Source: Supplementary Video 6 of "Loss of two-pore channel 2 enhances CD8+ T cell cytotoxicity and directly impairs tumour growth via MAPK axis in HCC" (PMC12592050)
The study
The authors knock out one of two lysosomal calcium channels, TPC2 or TRPML1 (ML1), in liver cancer cell lines and compare them with wild type for lysosome properties, growth and interaction with T cells.

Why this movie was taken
It is one of a set following silica pH-sensor microparticles given to wild-type and knockout cells. Here the cells are RIL175 (mouse hepatocellular carcinoma), ML1 knockout. The particles carry a pH-sensitive dye (FITC) and a reference dye (RBITC); their ratio reports local pH. A single panel shows a greyscale view of the cells with one tracked particle drawn as a coloured dot and its path as a line, colour-coded by local pH (cyan = neutral, magenta = acidic). Other particles are not marked. Live confocal time-lapses ran for 15 h at 37 °C; the frame interval is not given and no clock is printed. Scale bar 5 µm.

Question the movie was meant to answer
How do the position and local pH of a single sensor particle behave over time in these cells?

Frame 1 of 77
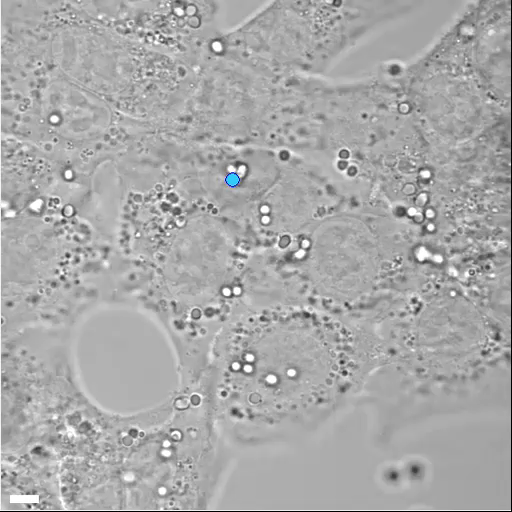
These appear to be RIL175 mouse liver cancer cells lacking TRPML1, spread as a nearly confluent sheet with a few cell-free gaps. Their large, smooth nuclei are ringed by granules and vesicles, which probably include lysosomes and lipid droplets, though transmitted-light contrast cannot tell them apart. The cells have been given silica sensor particles about 1.5–2 µm across. Cells generally engulf objects this size by phagocytosis or macropinocytosis; the new compartment then acidifies as V-ATPase pumps in protons and it fuses with late endosomes and lysosomes, while dynein tends to draw it toward the nucleus. In other work, TRPML1 releases lysosomal calcium that supports membrane fusion and this inward transport, so its loss could alter either. The tracked particle will report when and where acidification occurs, but attributing any defect to the knockout needs the wild-type movie.

At the start, the tracked particle reads near neutral, so it has not reached an acidic lysosome. It sits beside other particles over what looks like a nuclear region, and no path has yet been drawn. It is probably still on the upper cell surface or in a very young compartment; a single optical plane cannot separate these. Particles elsewhere look bright or dark partly because they lie at different heights, so their appearance does not reveal uptake.

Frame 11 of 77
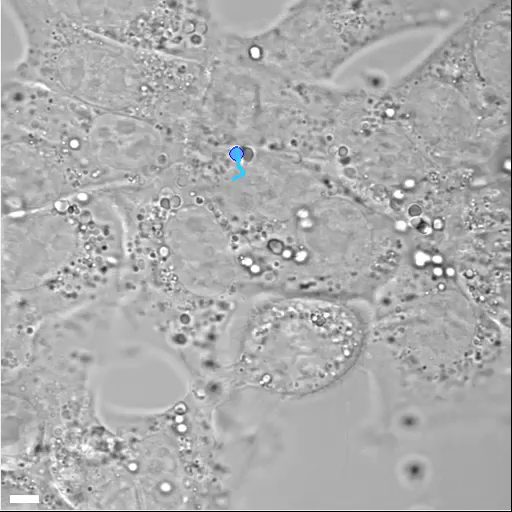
The tracked particle has drifted about 5 µm from over the apparent nucleus toward the cell's margin, nearly all of it by frame 5, and has then almost stalled. Its readout stepped slightly to the acidic side at frames 7–8 and eased part of the way back by frame 11, still far from strongly acidic. If a lasting shift follows, it would fit a newly internalised compartment starting to pump in protons; for now uptake is unproven. Neighbouring particles travel with it, so they may share a compartment or be carried together by cell movement, and the outward path gives no sign yet of dynein-driven delivery to the nucleus.

Below, one cell pulls in from its neighbours between frames 6 and 11, its margin sharpening and its granules crowding around the centre. This rounding could be entry into mitosis, but stress or detachment would look similar, and no chromosomes are resolved. The particles over that cell largely leave view, probably because the rising surface lifts them out of focus.

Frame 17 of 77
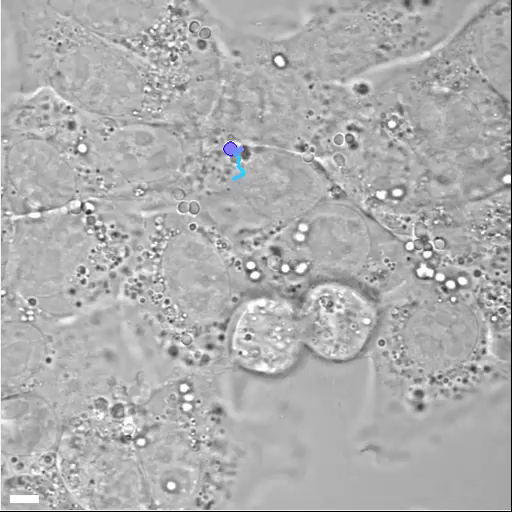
The tracked particle's surroundings are becoming more acidic while it barely travels. It shifts only about 1 µm and stays by its neighbour near the cell margin, yet its readout is clearly more acidic by frame 17, after an earlier dip at frame 14 that partly reversed. This strengthens the case for an internalised, maturing compartment, with V-ATPase probably pumping in protons before any delivery toward the nucleus. It still sits between neutral and acidic, so fusion with a mature lysosome is not established.

The rounded cell below was indeed in mitosis. It stays round through frame 15, held by thin retraction fibres, then elongates at frame 16 and is deeply furrowed by frame 17, as an actomyosin ring would do. A dark granule cluster passes intact into one daughter, so that cargo is inherited unequally. Loss of TRPML1 therefore does not prevent this cell from reaching cytokinesis. Elsewhere, neighbouring cells spread into the gaps, the lower one closing.

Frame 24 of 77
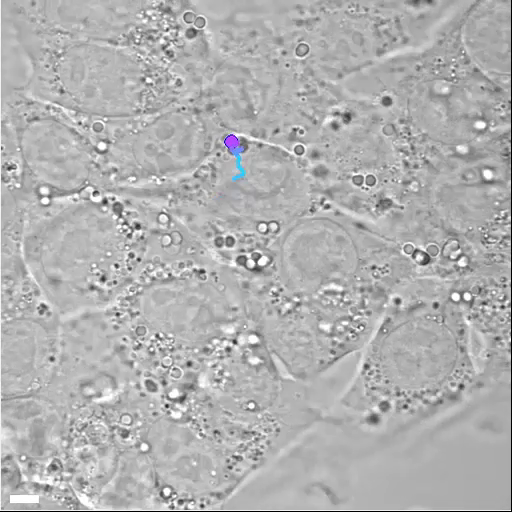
The particle's compartment keeps acidifying, now well past midway toward the acidic end of the scale, with most of the shift between frames 19 and 21 and little clear change after. The particle moves only about 1.5 µm, staying beside its neighbour near the cell margin. This sustained drop makes an internalised compartment the likeliest reading, probably with V-ATPase pumping protons and acidic endosomes or lysosomes fusing with it. Little transport accompanies it, so acidification does not seem to need a long inward journey here. TRPML1 loss evidently does not block it, though whether it slows it needs wild type.

The dividing cell constricts to two round daughters by frame 18. They begin flattening at frame 19 and are broadly spread by frame 22, probably as cortical tension relaxes and adhesions re-form. The granule cluster inherited by one daughter loosens after frame 19 and scatters through its cytoplasm. Daughters and neighbours then spread into the gap beneath them, which has largely closed.

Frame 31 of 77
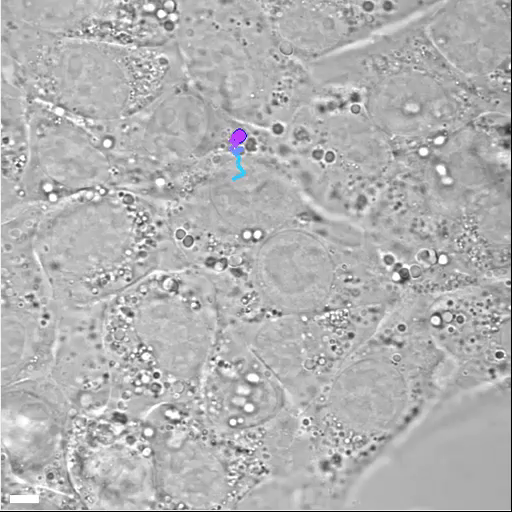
The particle's compartment is now acidifying only gently, edging toward the acidic end after the earlier steep drop, as expected if proton pumping is approaching balance with proton leak. The particle jitters about 1–2 µm beside its companion, just inside a cell border. Meanwhile, the nucleus below it shifts about 3 µm away, so the widening separation comes mainly from the cell rearranging, not from outward transport of the particle. No dynein-like run toward that nucleus is visible, although the particle's host cell is still ambiguous.

The cell sheet is spreading faster than the particle moves. Its free edge advances roughly 10 µm into the open area along its lower part and little at its upper end. A marginal cell carries its nucleus about 11 µm parallel to the edge, toward that lower part, and the small gaps behind it close. This probably reflects actin-driven protrusion together with cells sliding along the margin, so these TRPML1-deficient cells remain motile. At the lower left, a bright, raised patch appears over a cell from about frame 27. A smooth nuclear outline with nucleolus-like bodies stays visible beneath it, so a lifted membrane, debris or a dying cell above fits better than mitotic rounding.

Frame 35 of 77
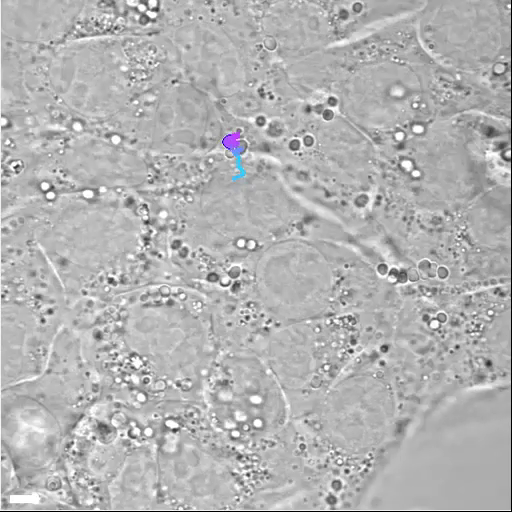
The particle's compartment loses some acidity: its readout slips back toward neutral by about a tenth of the colour scale, from frame 32 to its low at 34, and only begins to recover at 35. This is slightly larger than its earlier reversals. Leak may briefly outpace proton pumping, or a less acidic vesicle may have fused with the compartment; neither is visible here. The particle shifts about 2 µm, with two particles now clear beside it, while the nucleus below moves about 2 µm the same way. The host cell and its neighbours are therefore probably carrying it, with no sign of a dynein-driven run.

Elsewhere, vesicles shuffle but stay crowded along one side of a nucleus, so loss of TRPML1 does not abolish perinuclear clustering of granules, although these are not identified as lysosomes. Silica particles near a cell border gather into a tighter row, probably as the cells around them shift.

The free edge now advances only a few micrometres, slower than before. The bright patch at lower left still lies over a smooth nuclear outline, so that cell is probably not in mitosis.

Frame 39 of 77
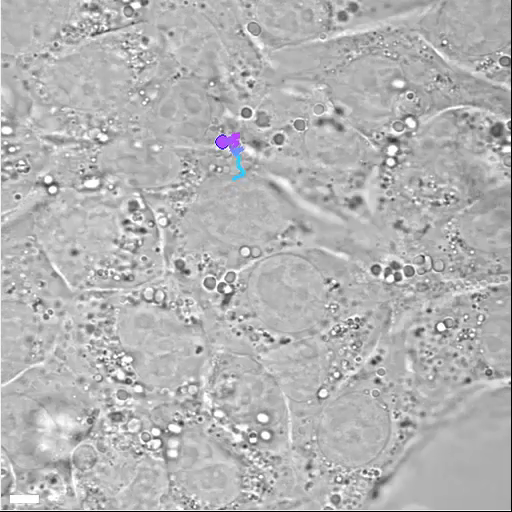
The particle's compartment is at its least acidic since the steep drop at frame 36, then slowly re-acidifies through 39 without regaining the level of frames 29–31. Proton pumping therefore probably recovers after a partial, reversible loss of acidity. The particle jitters, ending just over 1 µm from where it was, while the nucleus below shifts less. This still looks like cell rearrangement rather than motor-driven delivery. One neighbouring particle is visible just beneath it at frames 36–37 and is no longer clear by 39; it may have lost focus or be hidden by the track marking.

Nearby, two particles that had sat side by side move apart to roughly twice their spacing, so they probably do not share one tight compartment; local cell shape change or transport could separate them. By contrast, granules stay crowded beside the nucleus at lower left, which supports persistent perinuclear clustering without TRPML1.

The bright patch at lower left slides across the nucleus toward the neighbouring cell, and a round, bleb-like body appears beside it in frames 38–39. The nucleus keeps its outline, so a moving membrane fold, stress or debris is more plausible than mitosis. The free edge creeps only 1–2 µm.

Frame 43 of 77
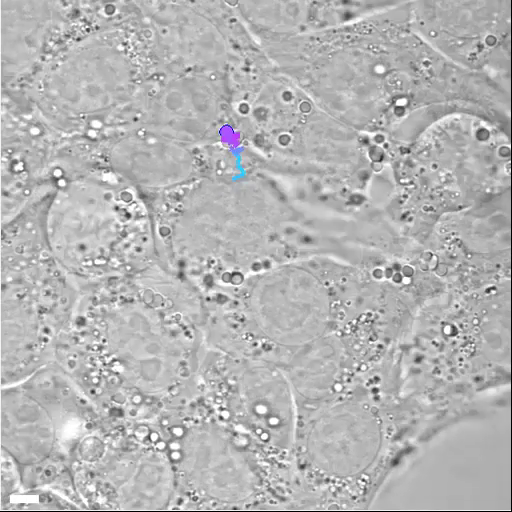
The tracked particle's compartment creeps toward the acidic end through frame 41, steps back abruptly toward neutral at frame 42 by about a tenth of the colour scale, and regains about half of that at 43. Acidity is therefore still unsettled, with pumping and leak or fusion events probably trading off. The particle moves about 2 µm, mostly at the same time as that step, ending near the margin of the nucleus above it. That cell may be its host, but such a short displacement amid shifting neighbours does not show dynein-driven delivery.

Left of centre, a flat cell begins rounding by frame 41. By frames 42–43 its margin is a sharp arc pulled away from its neighbours, with granules packed inside, as expected when cortical actomyosin tension rises and adhesions loosen. Mitotic entry is plausible, though no chromosomes are resolved. A large cell at far right also draws in behind a bright curved margin, and a small cell-free gap begins to open beside it, so it may be rounding too.

At lower left, the bright patch moves off the nucleus, which stays clearly outlined and flat, so that cell was probably never mitotic. Granules elsewhere stay perinuclear, and the free edge barely moves.

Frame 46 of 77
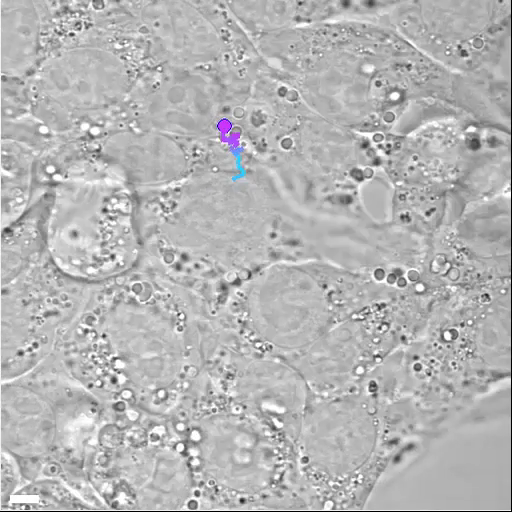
The tracked particle's compartment acidifies again: the loss seen by frame 43 reverses in frames 44–46, and by 45–46 the readout is more acidic than at any earlier time. Proton pumping, perhaps helped by fusion with acidic lysosomes, has therefore overcome the earlier partial loss. The particle moves only about 1 µm along the margin of the nucleus above it, too little to indicate a motor-driven run.

The rounded cell left of centre now elongates. It stays nearly circular through frame 44, turns squarer at 45 and becomes barrel-shaped by 46, narrowing as it lengthens, with granules packed along one side. The earlier dividing cell took a similar shape just before furrowing, so anaphase is plausible, but neither chromosomes nor a clear furrow is visible yet.

The large far-right cell keeps a smooth arc through frame 45. At 46 a wedge-shaped cleft cuts into its lower margin, between a granule-filled part and a smooth part, which could be a cleavage furrow or a local retraction. The gap beside it widens as it draws in. At lower left, additional granular, bleb-like bodies appear beside the bright patch, keeping stress or shed debris possible. The free edge holds its position.

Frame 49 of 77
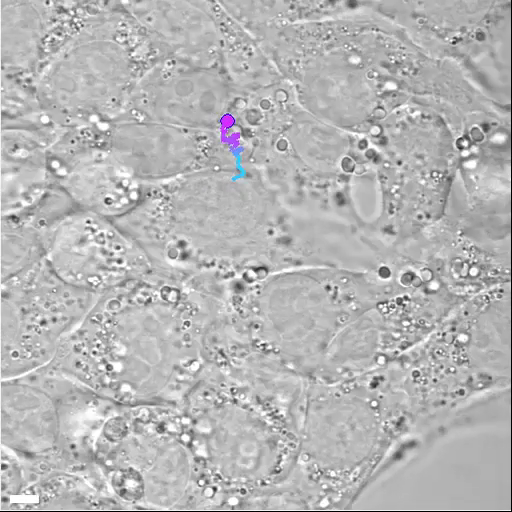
The rounded cell left of centre completes mitosis, confirming that its barrel shape was the elongation before cytokinesis. By frame 47 it has become two round bodies, so an actomyosin ring probably furrowed it within one frame interval. The daughters stay round at frame 48, then flatten by frame 49 as they presumably rebuild adhesions. Granules go to both: a coarse bright group lies in the upper daughter and a darker cluster in the lower, so this split is less one-sided than in the first division. Cells lacking TRPML1 have now divided at least twice here.

The far-right cell has probably divided as well. The cleft that opened at frame 46 separates a granule-filled dome from a smooth bright one by 47–48, and the granule-filled body flattens by 49 while the gap beside it shrinks. Most visible granules lie on one side. Part of the cell is out of view, so retraction between two overlapping cells is not excluded.

The tracked particle's compartment becomes slightly more acidic, reaching its lowest pH so far by frame 49. It moves only about 1 µm beside the nucleus, so the added acidity probably reflects proton pumping or local fusion with lysosomes rather than a long transport run.

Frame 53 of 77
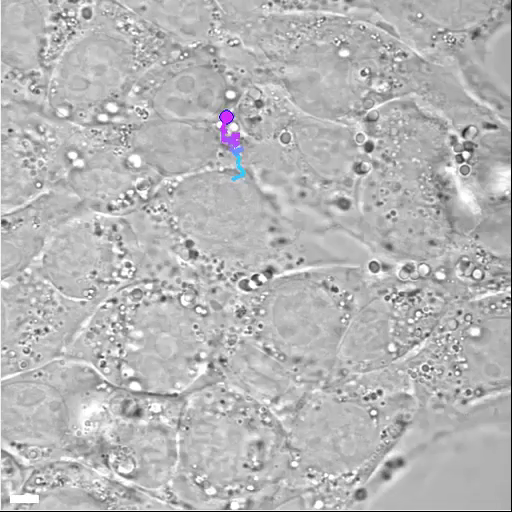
The tracked particle's compartment holds the low pH it reached by frame 49, so proton pumping still at least matches leak. The particle moves less than 1 µm and stays at the nuclear margin. Two bright particles flank it in frames 52–53, much like the pair beside it at the start, so the group may have stayed together while its members passed in and out of focus. A third sits a little farther off, over the nuclear margin.

The daughters left of centre finish respreading. By frame 53 both are flat, with the lower daughter's nucleus clearly outlined and granules gathered beside it. These cells re-form a perinuclear granule cluster soon after division without TRPML1, although the granules remain unidentified.

The small oval gap right of centre shrinks at frame 50 and is gone by 51, probably closed as the flattening cell beside it respreads. At the bottom centre, a cell whose granules ring its nucleus at frame 50 develops a sharp, straight border with its neighbour from 51 and a smooth, curved margin by 52, which could be the start of mitotic rounding. Above it, two large particles drift about 4 µm steadily as the nucleus shifts roughly 3 µm the same way, favouring carriage by the cell over motor-driven runs.

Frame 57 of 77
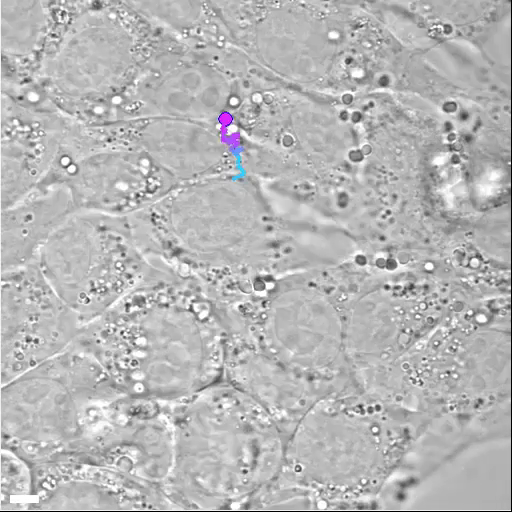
The tracked particle's compartment stays at its low-pH plateau, so proton pumping still keeps pace with leak, and the particle moves less than 1 µm with two bright particles still flanking it. A cell border beneath the upper nucleus now runs clearly toward it, making host assignment less certain.

The bottom-centre cell is rounding up. Its margin draws into a broad, smooth arc, separating from neighbours at its upper corners by frames 56–57, its granules thin out to the rim, and its nuclear outline is no longer clear. Mitotic entry is likely, although no chromosomes are resolved.

The cells to the right are more mobile. Between frames 54 and 55, particles along one side of a large cell jump about 4 µm as its border and a neighbouring nucleus move broadly the same way, then nearly stop. This favours a burst of cell shape change over motor-driven runs.

At far right, the bright streak broadens into a lumpy, raised mass by frames 56–57. With no smooth rounding or furrow, ruffling, contraction or stress is more plausible than mitosis. At lower right, the free edge advances a few micrometres again, probably by renewed protrusion.

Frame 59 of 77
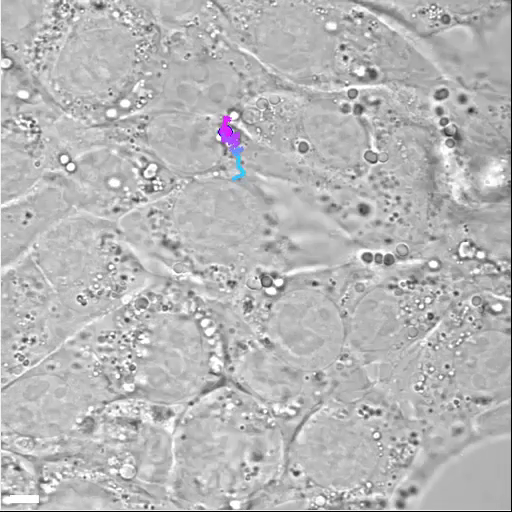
The tracked particle's compartment stays strongly acidic while it retreats about 2 µm along its earlier path, so its low pH does not depend on staying beside the upper nucleus. The bright particle beside it moves the same way, whereas that nucleus shifts slightly in the opposite direction. This weakens the upper cell as host: the particle now lies at the margin of the nucleus beneath, although overlapping cells remain possible. Shared motion with its neighbour favours carriage by a shifting border or cytoplasm, but short motor-driven transport is not excluded.

At far right, the raised mass narrows and dims without a furrow, suggesting that the ruffled or contracted region is settling back. Particles beside it shift about 2 µm and pack into a tighter row, probably pushed together by the moving cell surface. The lower particle row also closes its gap by frame 58.

At lower left, the bright patch largely disappears by frame 59, consistent with respreading or debris leaving focus. The free edge barely advances.

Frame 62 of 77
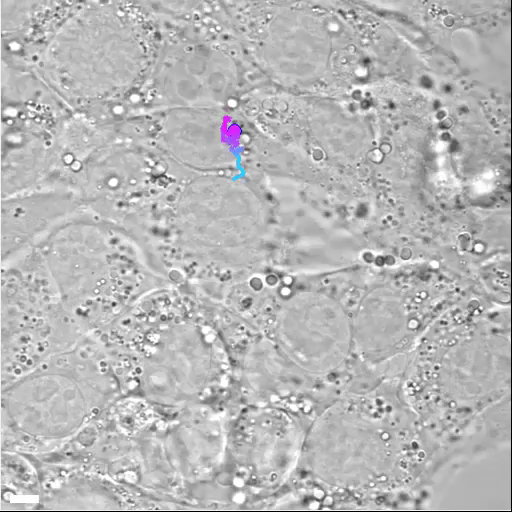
The large cell at the bottom centre divides, the third division that is clear in this movie. It is still broad and rounded at frames 59–60, with granules kept to its rim and a smoother centre, as in a cell whose spindle excludes organelles. It widens into a squat barrel at frame 61, as in anaphase elongation, and draws back from the cells below it, opening a small cell-free space. By frame 62 a new boundary splits it into side-by-side bodies, probably after rapid actomyosin furrowing. Neither spindle nor chromosomes can be identified in this contrast. Granules show mainly in the upper part of the right daughter, though some may lie out of focus in the other. Division thus continues without TRPML1.

The tracked particle's compartment stays near the acidic end, so proton pumping still offsets leak. It moves about 1.5–2 µm, in the same direction as the nucleus beside it, again favouring carriage by the cell. The bright particle above separates by another 1–2 µm, so those two probably do not share one tight compartment. The free edge barely moves.

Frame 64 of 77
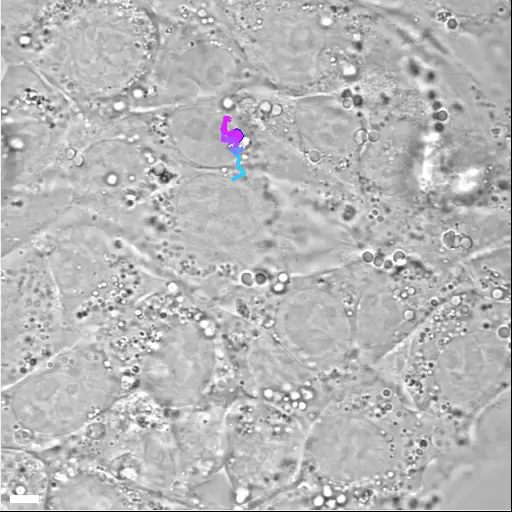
The daughters of the third division begin respreading, probably as cortical tension relaxes and adhesions re-form. They lose their bright, raised look by frame 63, and by frame 64 both are flatter, with a sharp border between them and a smooth wedge-shaped space at its lower end. The right daughter's granules remain toward its upper side, and neither nucleus is clear yet.

The tracked particle's compartment stays near the acidic end, so proton pumping still offsets leak. It drifts about 1 µm back along its earlier path. A bright particle just below it stays close, while the one above does not follow. The lower particle may be the original companion, but its identity is unproven.

At far right, the raised mass persists and shifts about 3 µm inward, rather than fully settling as it seemed to by frame 59. Nearby particles and pairs move 1–4 µm broadly the same way, favouring contraction or cell-border movement that carries them over separate motor-driven runs.

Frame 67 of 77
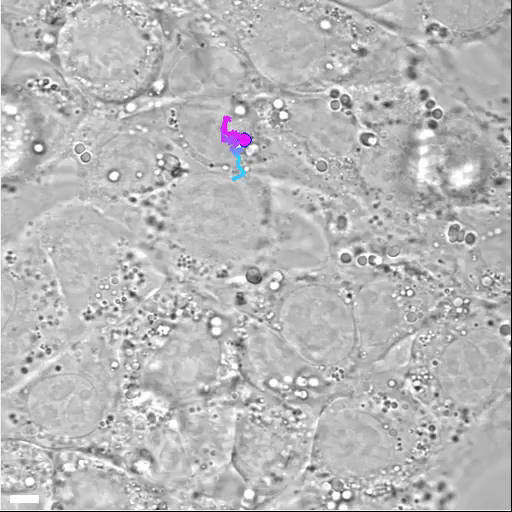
The cell at upper left appears to be entering mitosis: it draws its margin into a nearly complete circle by frame 66 and holds that shape through 67, with granules packed around the rim. Rising cortical actomyosin tension and loosening adhesions would produce this, as in the two earlier cells that rounded and then split, but no chromosomes are resolved yet. At the left edge, another cell pulls in from frame 65 and turns bright and grainy by 67; much of it lies out of view, so stress is as plausible as mitosis.

The tracked particle's compartment becomes slightly more acidic, within its earlier plateau fluctuations, so proton pumping still keeps pace with leak. It moves about 1.5 µm together with the bright particles above and below it, which favours carriage by the cell over a motor-driven run. The upper one failed to follow earlier, so shared motion does not prove a shared compartment.

The third division's daughters keep flattening, their mutual border still sharp. At far right, the raised mass becomes more compact without furrowing, favouring contraction.

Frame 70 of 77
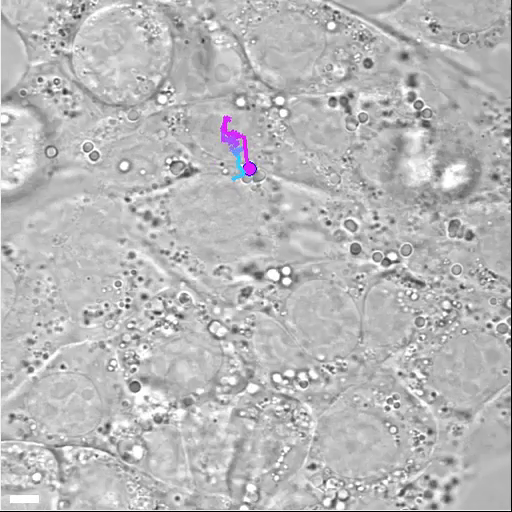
The tracked particle makes its longest directed move since acidifying, about 5 µm at a steady 1.7 µm per frame toward the nucleus beneath, ending at that cell's border. Its compartment stays at the acidic end, so proton pumping keeps pace with leak during the trip. The bright particle just below travels with it, whereas the upper particle shifts slightly the other way and the lower nucleus and border barely move. Carriage by the whole cell therefore fits less well than before; dynein-driven transport is plausible, though local cytoplasmic flow or a moving membrane fold could do the same. If motor-driven, late inward movement remains possible without TRPML1.

The upper-left cell stays round, with a smooth margin and no elongation, consistent with a cell still before anaphase. The cell at the left edge rounds behind a sharp arc, making mitosis likelier than it seemed at frame 67, though it remains partly out of view. The far-right mass persists without furrowing.

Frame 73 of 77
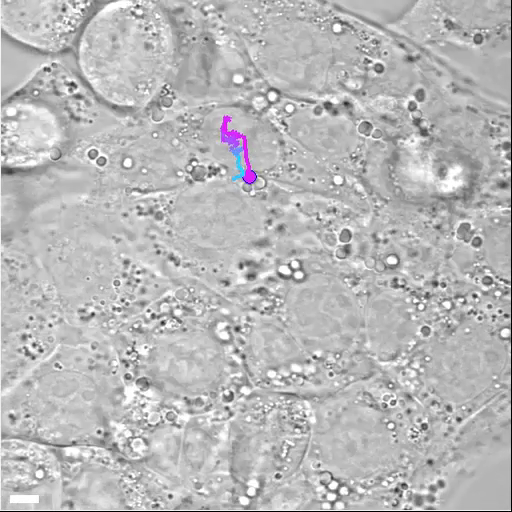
The tracked particle's directed run ends at the border beside the lower nucleus. It stays close to its bright companions and covers only about 1.5 µm over three frames, mostly in the last, roughly as the border beside it shifts. Its compartment stays at the acidic end, so proton pumping still matches leak. Brief motor-driven transport followed by tethering or confinement would fit, but cell movement could carry this last step.

The left-edge cell may now be dividing. By frame 71 its bright body shortens abruptly, and a smoother, dimmer body appears beneath it. This resembles separating daughters, although no furrow is in view and local contraction could look similar. Meanwhile, the upper-left cell becomes slightly oval without furrowing, either from early anaphase elongation or squeezing by neighbours. In the corner beside it, another cell draws into a sharp arc by frame 73, widening a cell-free gap, as mitotic rounding or stress would. The far-right mass becomes more ragged but does not divide.

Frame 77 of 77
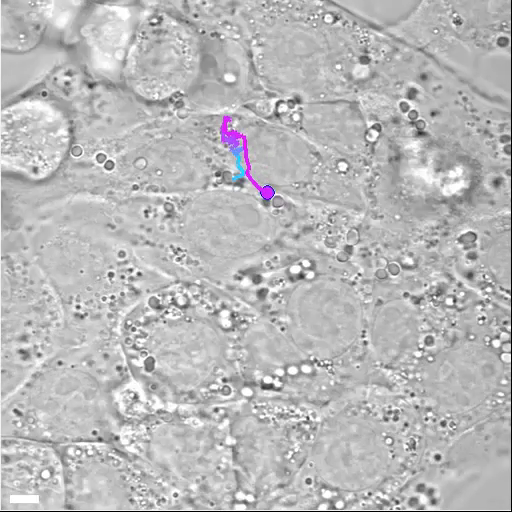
The upper-left cell completes the movie's fourth clear division. It widens and tilts into an oval by frame 75, and by 76 a bright body and a granular round one lie side by side, as expected after rapid actomyosin furrowing within one frame interval. Both daughters are still raised at the end, with visible granules mainly in the right one. The cell in the corner beside it probably divides in the last interval: its smooth arc at 76 gives way at 77 to a smaller round body and a bright, raised body next to it, though much of it is out of view. The left-edge cell stays round to the end and moves farther into view. Earlier daughters flattened sooner, so its division stays plausible but unproven.

The tracked particle moves about 4 µm steadily along the border between two cells, with its companions close beside it. The nuclei above and below also shift several micrometres broadly sideways with it, as do other particles nearby, so carriage by rearranging cells again fits better than a motor-driven run. Its compartment stays at the acidic end. Slow acidification followed by a stable low pH is therefore possible without TRPML1; whether either is altered needs matched wild-type particles.

